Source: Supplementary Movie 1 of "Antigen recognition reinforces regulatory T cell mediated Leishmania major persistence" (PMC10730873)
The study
The authors use T cells from PEG mice, whose T cell receptor recognises a peptide of the parasite protein PEPCK, to study effector and regulatory T cells during skin infection, with two-photon microscopy in living mice and in collagen gels.

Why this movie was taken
It compares two kinds of Th1 cells in infected ear skin of anaesthetised C57BL/6 mice. Wild-type control and PEG Th1 cells, grown in culture for 7 days, were dyed and injected together intravenously; imaging was 1 day later. Recordings are from week 3 (acute) or week 15 (healed skin) after infection. In the week 15 frame, labels give control Th1 blue, PEG Th1 red and GFP L. major green; the written description gives the reverse T cell colours, and dyes were swapped between experiments, so follow the on-screen labels. The related figure outlines lesion and hair follicles. Frames are projections of 12 planes, 4 µm apart, taken every 15 s. Scale bar 50 µm.

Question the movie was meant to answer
How do control and parasite-specific Th1 cells distribute and move in infected skin at each stage?

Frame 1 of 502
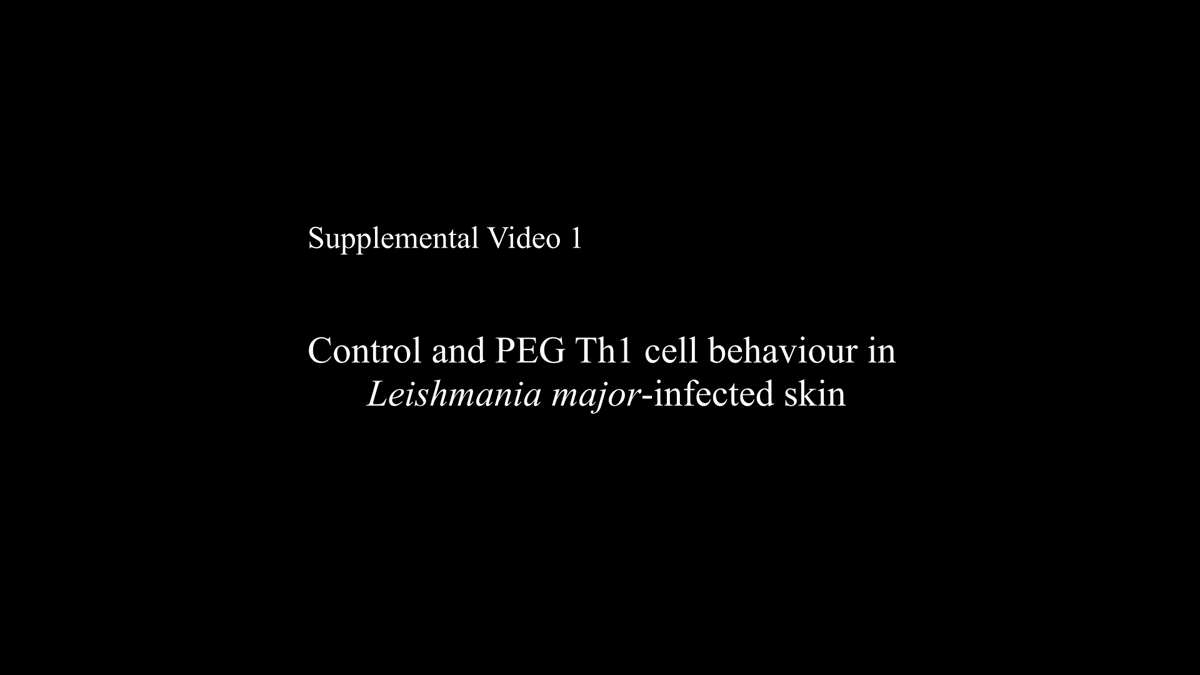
Leishmania major lives in the skin mainly inside phagocytes such as macrophages and monocyte-derived cells, which present parasite peptides on MHC class II. From other work, Th1 cells that recognise these peptides release interferon-γ, which drives infected and neighbouring phagocytes to make nitric oxide and kill parasites. Healing is usually incomplete, and a small parasite population persists in clinically resolved skin.

To act, a circulating Th1 cell must leave dermal vessels through inflamed endothelium, crawl through collagen and find a presenting cell. T cell receptor engagement commonly slows or arrests a crawling cell, whereas chemokines and inflammation can recruit and guide T cells whatever their specificity. Injecting PEG and control Th1 cells together separates these influences: both meet the same tissue, but only the PEG population is enriched for PEPCK recognition. Comparing week 3 with week 15 then asks how their positioning and motility depend on parasite load and inflammation. One day after transfer, both have had time to enter the skin.

This frame is only the title card, naming control and PEG Th1 behaviour in infected skin; it shows no cells or parasites, so the state of the tissue cannot yet be judged.

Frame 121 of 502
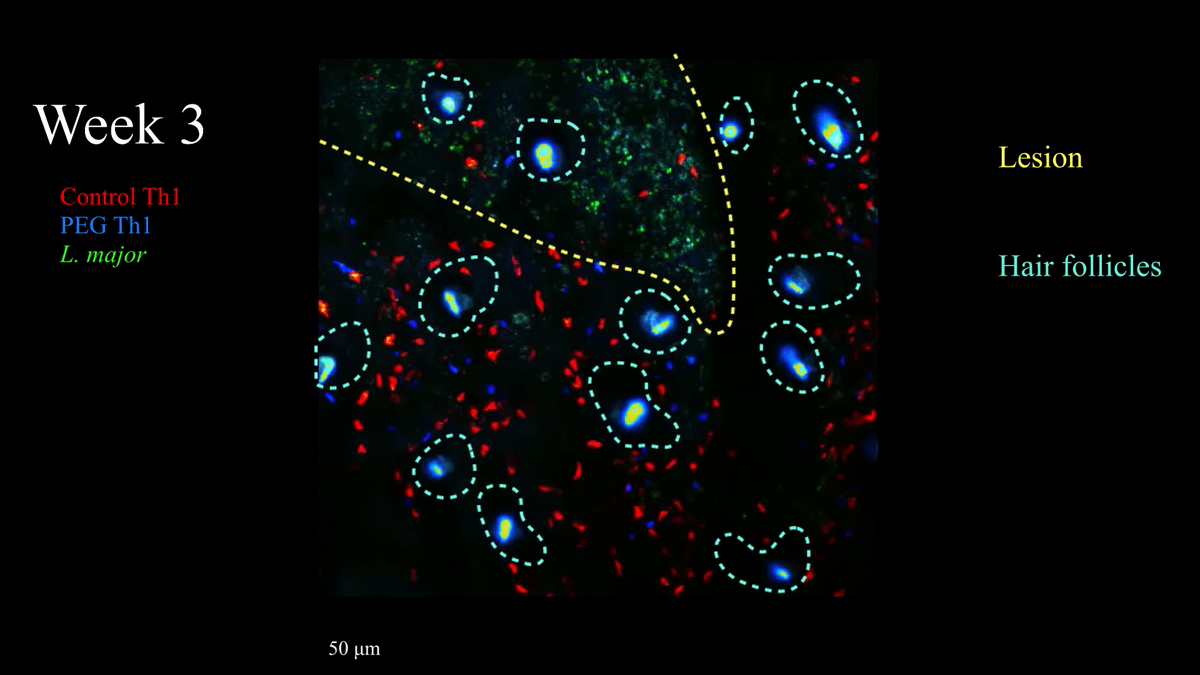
In acutely infected skin at week 3, transferred Th1 cells have entered the tissue, but most lie outside the parasite-rich lesion. L. major is concentrated inside the lesion as many small GFP-positive spots, probably mostly in phagocytes. Control Th1 cells crowd the surrounding dermis, with only about nine inside, roughly a third of their density outside. PEG Th1 cells are also found mainly outside, so PEPCK recognition has not produced obvious accumulation among the parasites. Control cells need no parasite antigen to get here, which fits recruitment by inflamed vessels.

Both populations stopping short suggests a shared limit, perhaps few usable vessels within the lesion or densely packed phagocytes and altered matrix that hinder crawling. PEG cells look sparser here, but unequal input, dye brightness or retention elsewhere could explain that. Many control cells are elongated, as crawling T cells often are, though one view cannot show speed or arrest. Bright hair shafts within follicles are autofluorescent, not PEG cells. Beside the densest parasites runs a strip where T cells, parasites and tissue background all fade, so the lesion's edge there may partly mark where tissue can be imaged.

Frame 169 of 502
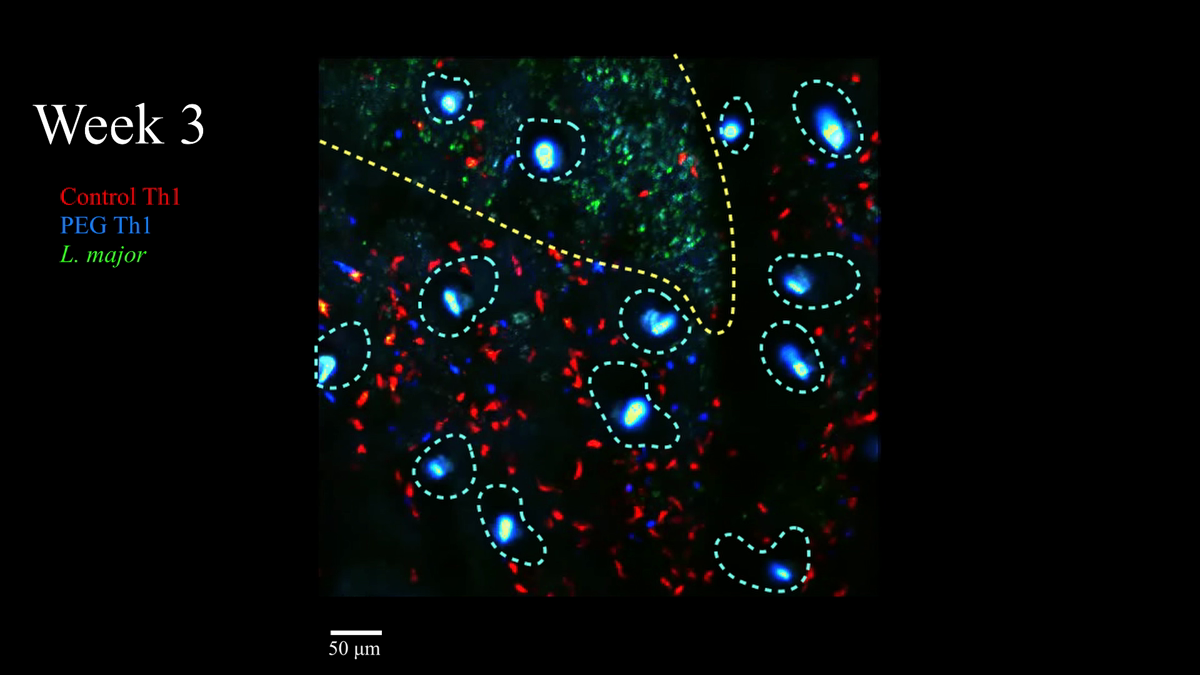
The Th1 cells show no clear redistribution here. Control and PEG cells keep nearly the same positions around the follicles and outside the lesion, and L. major keeps its cluster pattern inside it. This should not be read as T cell arrest: the view is identical through the first part of the interval, as if held still for the labels, so little or no tissue time may have passed. The later slight brightening also affects the hair shafts, so it does not indicate parasite growth.

The steady pattern does sharpen one point. A few PEG and control cells lie within the lesion outline, so exclusion is partial and applies to both populations. The limit may therefore be on how many cells enter or stay, rather than an absolute barrier. Whether PEG cells among parasites slow down, as antigen contact would predict, or simply crawl poorly in dense infiltrate needs tracks through time.

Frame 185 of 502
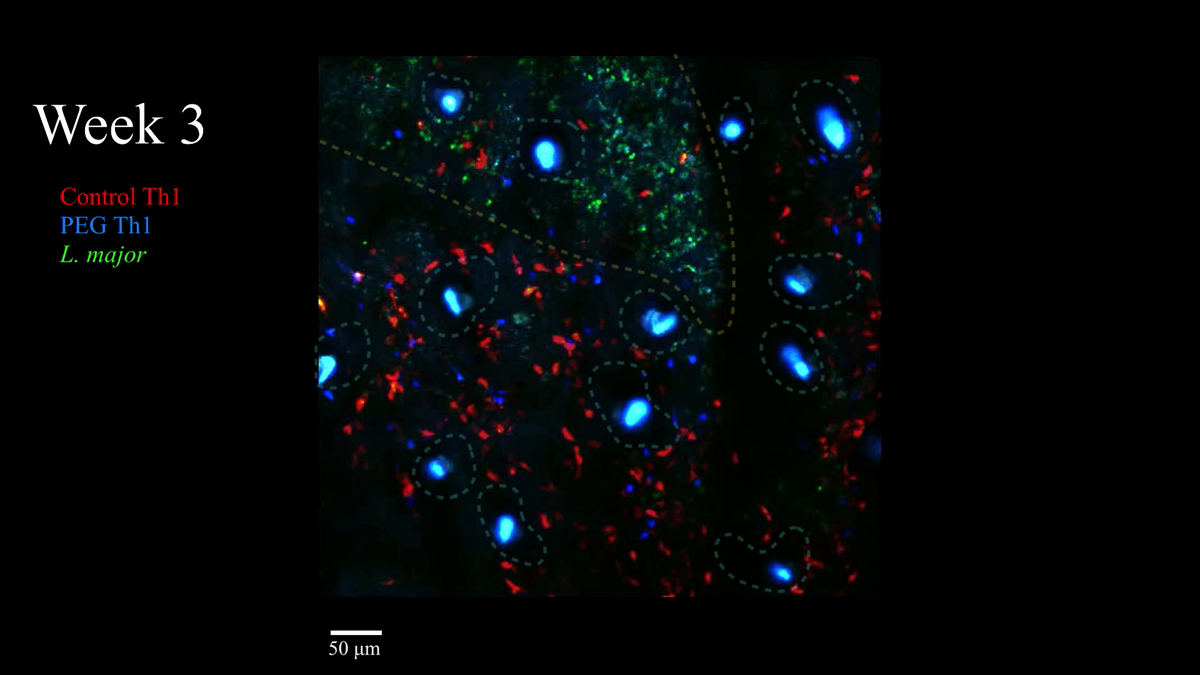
Th1 cells of both kinds are now crawling through the dermis outside the lesion. Control and PEG cells there shift position and change between elongated and compact shapes, while hair shafts and the parasite pattern stay in register, so this is cell movement rather than tissue drift. That settles the earlier doubt: these cells had not arrested. Since control cells move without recognising PEPCK, inflamed skin itself supports this motility, probably through chemokines and contact with matrix.

Inside the lesion, behaviour looks more mixed. A control cell among dense L. major and another near the lesion edge barely move, while a PEG cell beside a follicle changes from elongated to compact and shifts. Poorly moving control cells suggest that dense infiltrate or altered matrix can restrain T cells without PEPCK recognition, though so few cells cannot exclude antigen-driven slowing of PEG cells. Neither population visibly streams into the lesion, so local crawling leaves the uneven distribution intact.

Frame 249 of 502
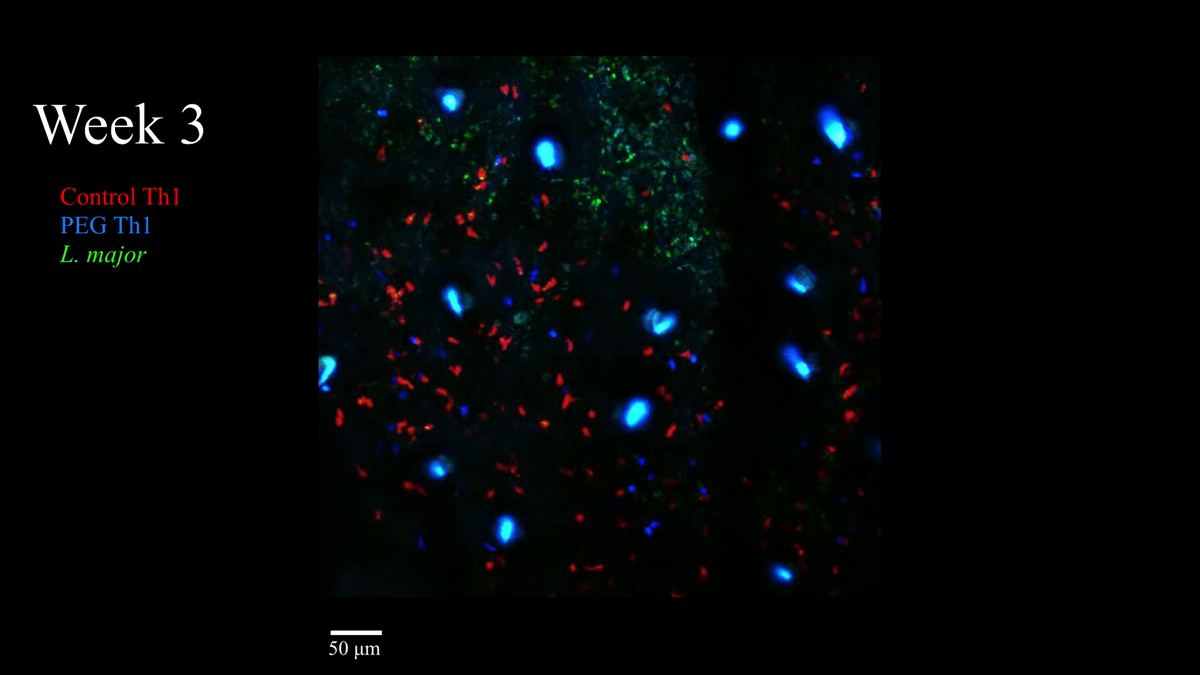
Th1 cells outside the lesion keep crawling, control cells typically shifting about 13 µm in three minutes, and some now push into the lesion's parasite-sparse part. Control cells there roughly double, from about five to ten, and move at least as readily as outside. The parasite-dense part stays nearly empty. Limited access therefore belongs mainly to the dense infiltrate, where packed phagocytes, matrix or local cues probably hinder entry.

Two control cells hold their ground, one at the lesion edge and one among dense parasites. Restraint by crowding or adhesion would explain this without PEPCK recognition, though both touch parasite or bright tissue signal.

A different stillness appears far from the main lesion. Four or five PEG cells around a weak L. major patch keep their places throughout, shifting a typical 3–4 µm in three minutes, while control cells crawl past them. Because both populations share that tissue, this fits local antigen holding PEG cells, although contacts with phagocytes are not resolved. PEG cells show no such build-up among the dense parasites.

Control cells farthest from the lesion look dimmer and sparser, but loss of focus or bleaching could explain this as well as departure.

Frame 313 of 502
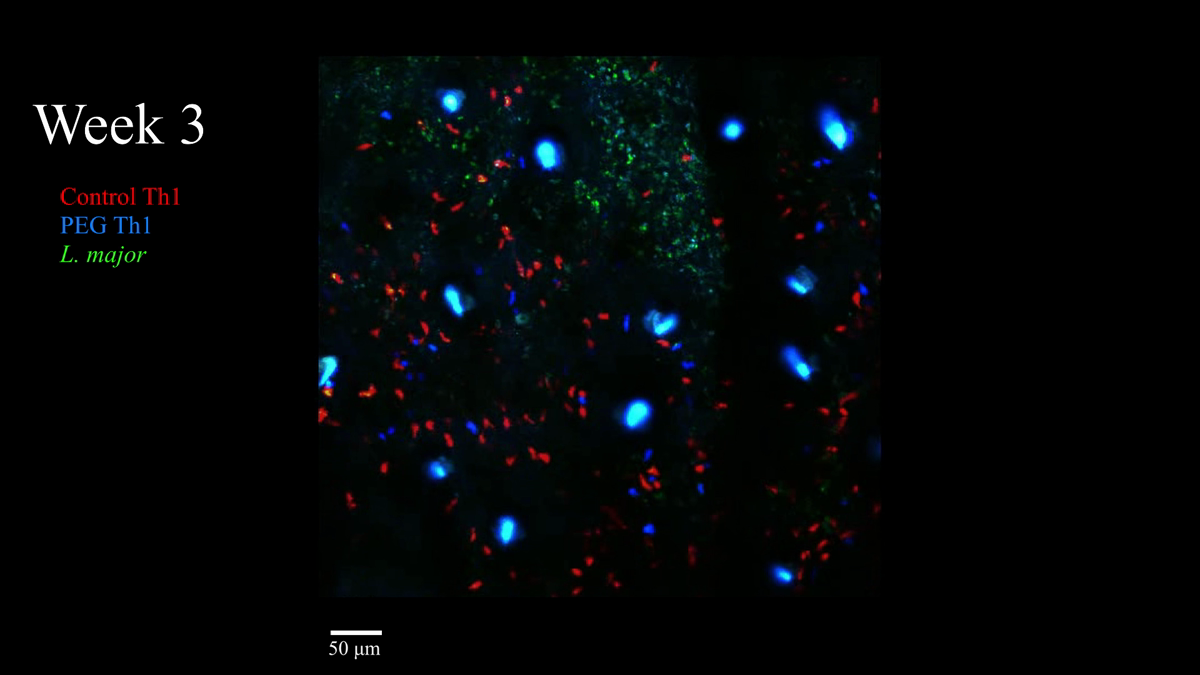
Th1 cells of both kinds go on exchanging places in the dermis outside the lesion. Control cells leave their earlier spots and briefly form new loose groupings, including a row between follicles, while PEG cells beside the follicles turn elongated, as crawling cells do. Such short-lived groupings probably reflect shared paths through the collagen. The control cells that entered the parasite-sparse part of the lesion stay at about the same number, yet the densest parasites still receive almost none.

The PEG cells around the weak GFP-positive patch far from the main lesion remain in the same places for another ten minutes or so, changing shape slightly. They are the same cells, since each can be followed from image to image, while control cells around them come and go. Antigen presented at this small patch is the likeliest cause, because control cells in the same matrix are not held.

Control cells farthest from the lesion partly regain their brightness, so focus or depth explains much of the earlier dimming. Some stationary control-labelled objects also carry green signal; these may be phagocytes holding dye, or cells overlapping parasites in depth, so they are weak evidence for T cell restraint.

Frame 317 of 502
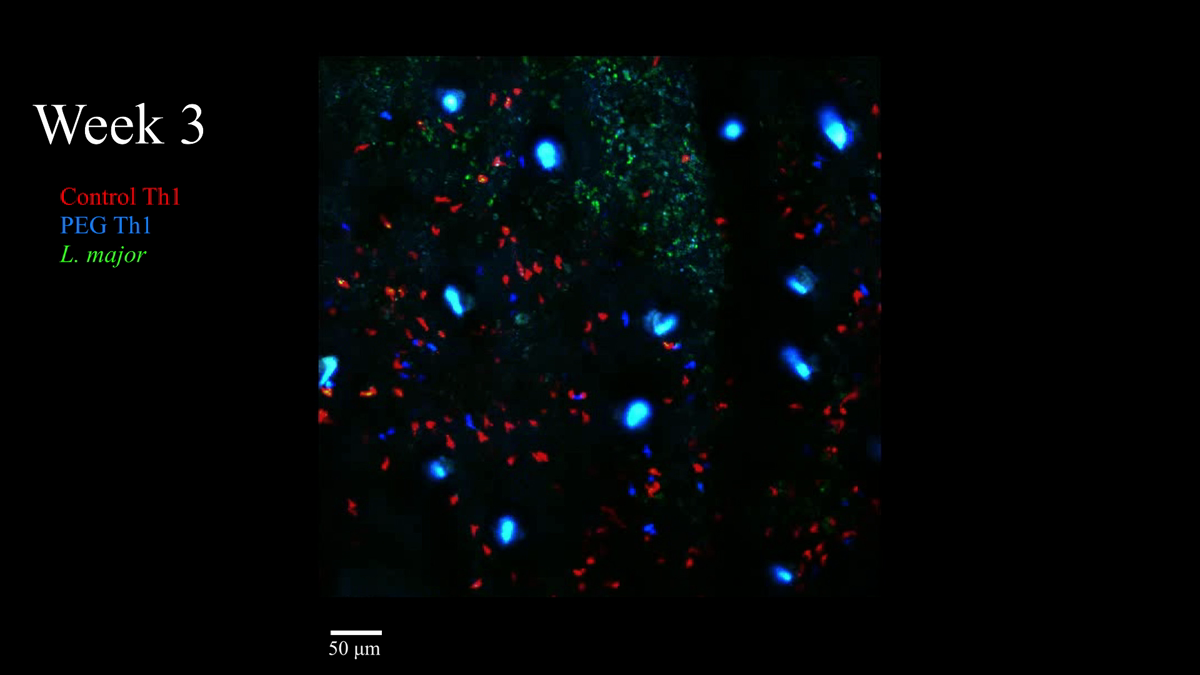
Th1 cells outside the lesion are reshaping and making short moves, a sample of well under a minute of the amoeboid crawling already seen. T cells crawl by extending an actin-rich front and contracting a myosin-driven rear, so they alternate between long and compact forms. A PEG cell in the row between follicles stretches out as it shifts about 6 µm, while another, beside a follicle, stays elongated and hardly moves. Shape alone is therefore a poor guide to whether a cell is being held by antigen.

Another PEG cell slips between two control cells, and beside an outer follicle one PEG cell glides over a neighbour that stays in place. Both populations probably use the same gaps in the matrix, although cells stacked in depth could look like neighbours in this projection. At the weak parasite patch farther from the lesion, control cells reshape around a PEG cell that has long kept its position, so they and not the PEG cell are the newcomers.

The dense L. major pattern is unchanged, and no cells visibly move into it; the interval is too short to test whether they can.

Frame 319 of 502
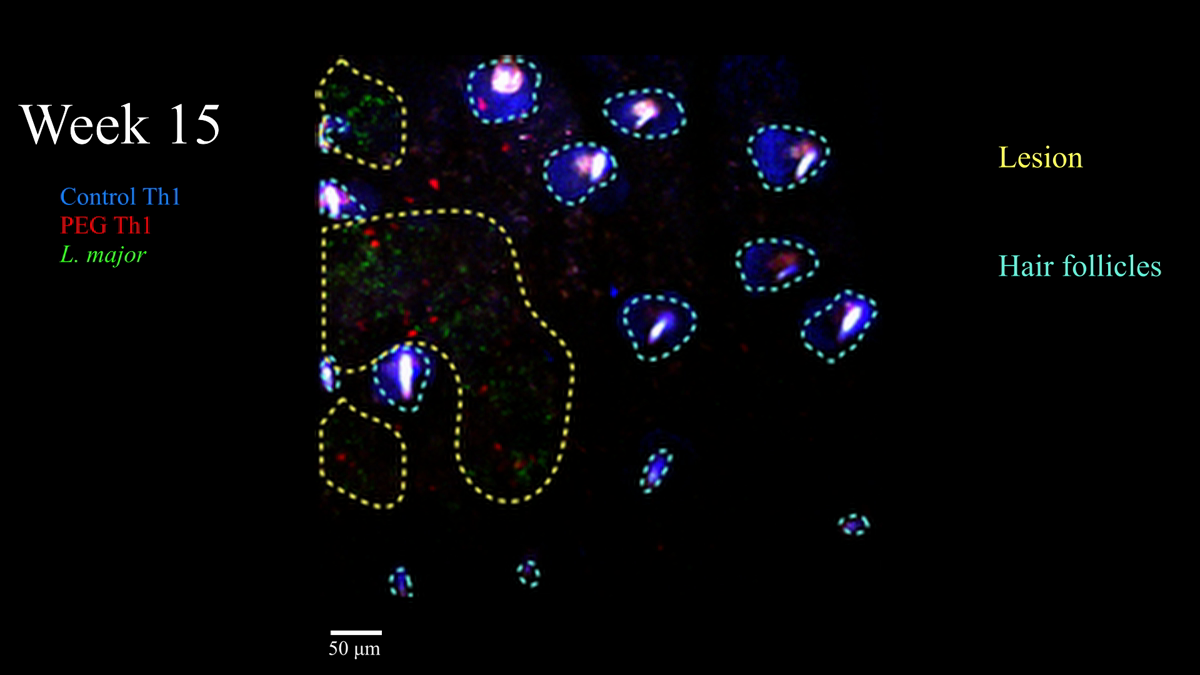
In clinically healed skin at week 15, a different recording from week 3, far fewer transferred Th1 cells occupy the dermis, and those remaining are mostly parasite-specific. The loss is almost all among control cells: about fifteen PEG cells are visible, not far below week 3, but only two control cells. L. major persists as sparser GFP-positive patches within the outlined lesion areas. PEG Th1 cells lie among these parasites, with a few just outside. One control cell sits next to a follicle beyond the lesion, and a fainter, elongated one lies inside the lesion's lower lobe near its border.

This reverses the week 3 pattern, when control cells were abundant and both populations lay mainly outside. As inflammation resolves, vessels probably display fewer adhesion molecules and chemokines, so recruitment regardless of specificity falls. PEG cells may then accumulate because phagocytes presenting PEPCK hold them locally, and a less crowded lesion may be easier to enter. Unequal input or weaker detection of the control dye, which overlaps follicle autofluorescence, could exaggerate the difference.

The cells have not visibly moved since this recording began, too short a time to tell arrest from slow crawling.

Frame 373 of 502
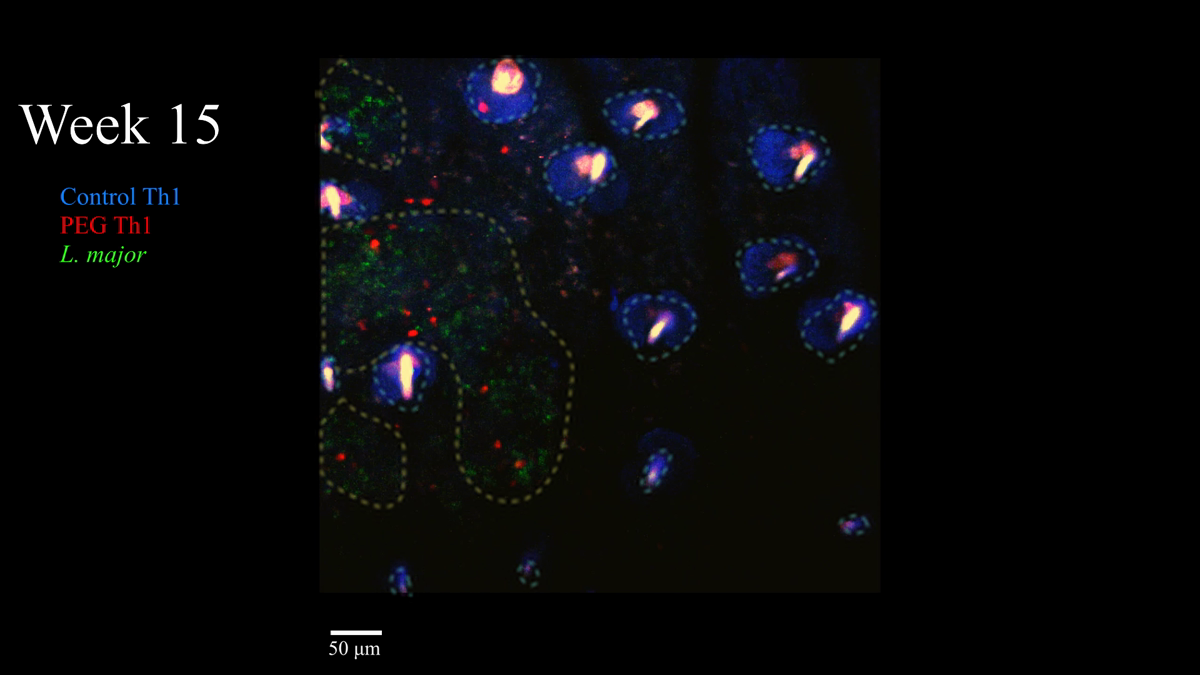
Parasite-specific Th1 cells in the healed skin now behave differently according to place. Most PEG cells among L. major in the lesion, including those near the enclosed follicle and in its lower lobe, keep their positions and compact shapes. Just outside the lesion edge, a PEG cell shifts by about 20 µm toward that edge, stretching out as it comes alongside a second PEG cell. The control cell beside the follicle slides about 12 µm along it. The view was held still for most of this interval, so these moves took only the final three minutes or so, and the cells inside had equally little time. The two control cells look longer partly because the held image still overlaps the moving one.

Motility outside shows that healed dermis still permits crawling. Stable positions among parasites fit T cell receptor engagement with phagocytes presenting PEPCK, which would hold PEG cells and focus interferon-γ there. The control cell inside the lobe shifts only a few micrometres so far, and not every PEG cell outside moves, so local crowding or adhesion could also restrain them. The overall brightening makes fainter spots visible, which should not be counted as new arrivals.

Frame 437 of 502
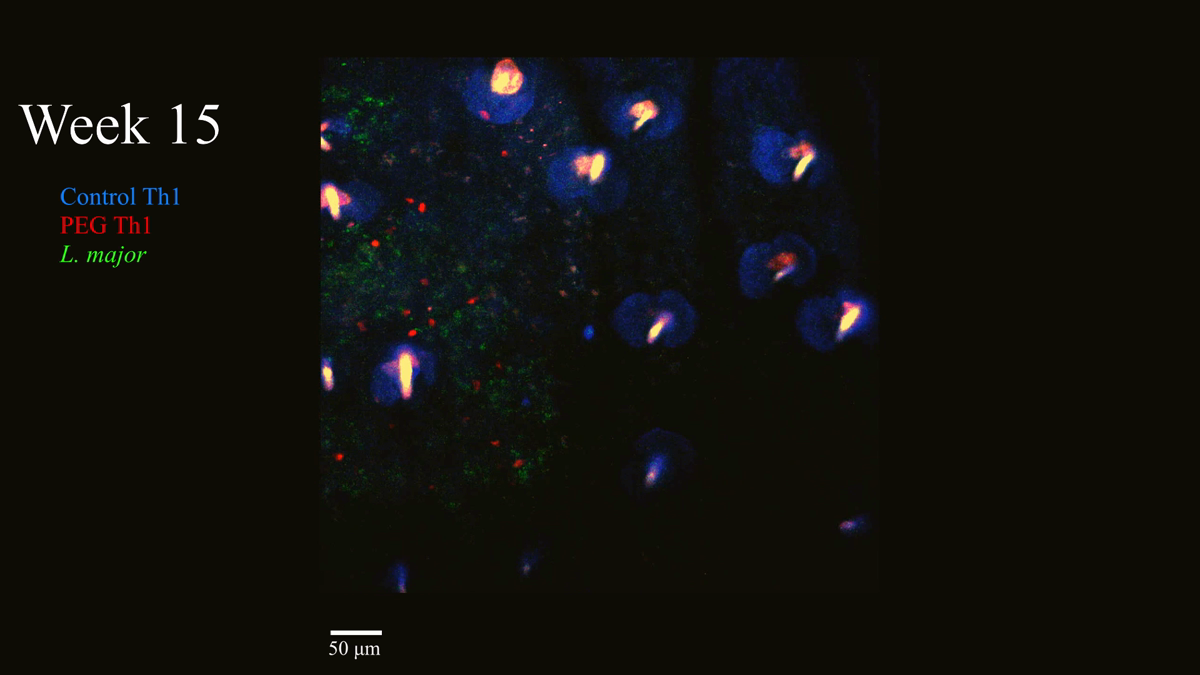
Control Th1 cells crawl freely in healed skin, both outside and among parasites. The one at the follicle leaves it and moves roughly 40 µm toward the lesion, then rounds up and stays put for the second half of the interval, still outside the parasite area. Its pause cannot come from PEPCK recognition, and probably reflects a turn, adhesion or matrix. The fainter control cell inside the lower lobe crawls about 45 µm through L. major-rich tissue before it too slows, so the lesion admits control cells and lets them move.

Most PEG cells among L. major hold the same places over this whole period, within a few micrometres, including the group above the enclosed follicle and those in the lower lobe. Since a control cell crosses the same lobe, crowding alone is a poor explanation, and retention by antigen-presenting phagocytes becomes likelier. Retention is not uniform: two PEG cells become visible among the parasites, probably after crawling up into the imaged depth, and another at the edge of the lobe dims and shifts slightly.

The PEG pair just outside the lesion mainly reshapes, showing that limited movement is not confined to parasite-rich tissue.

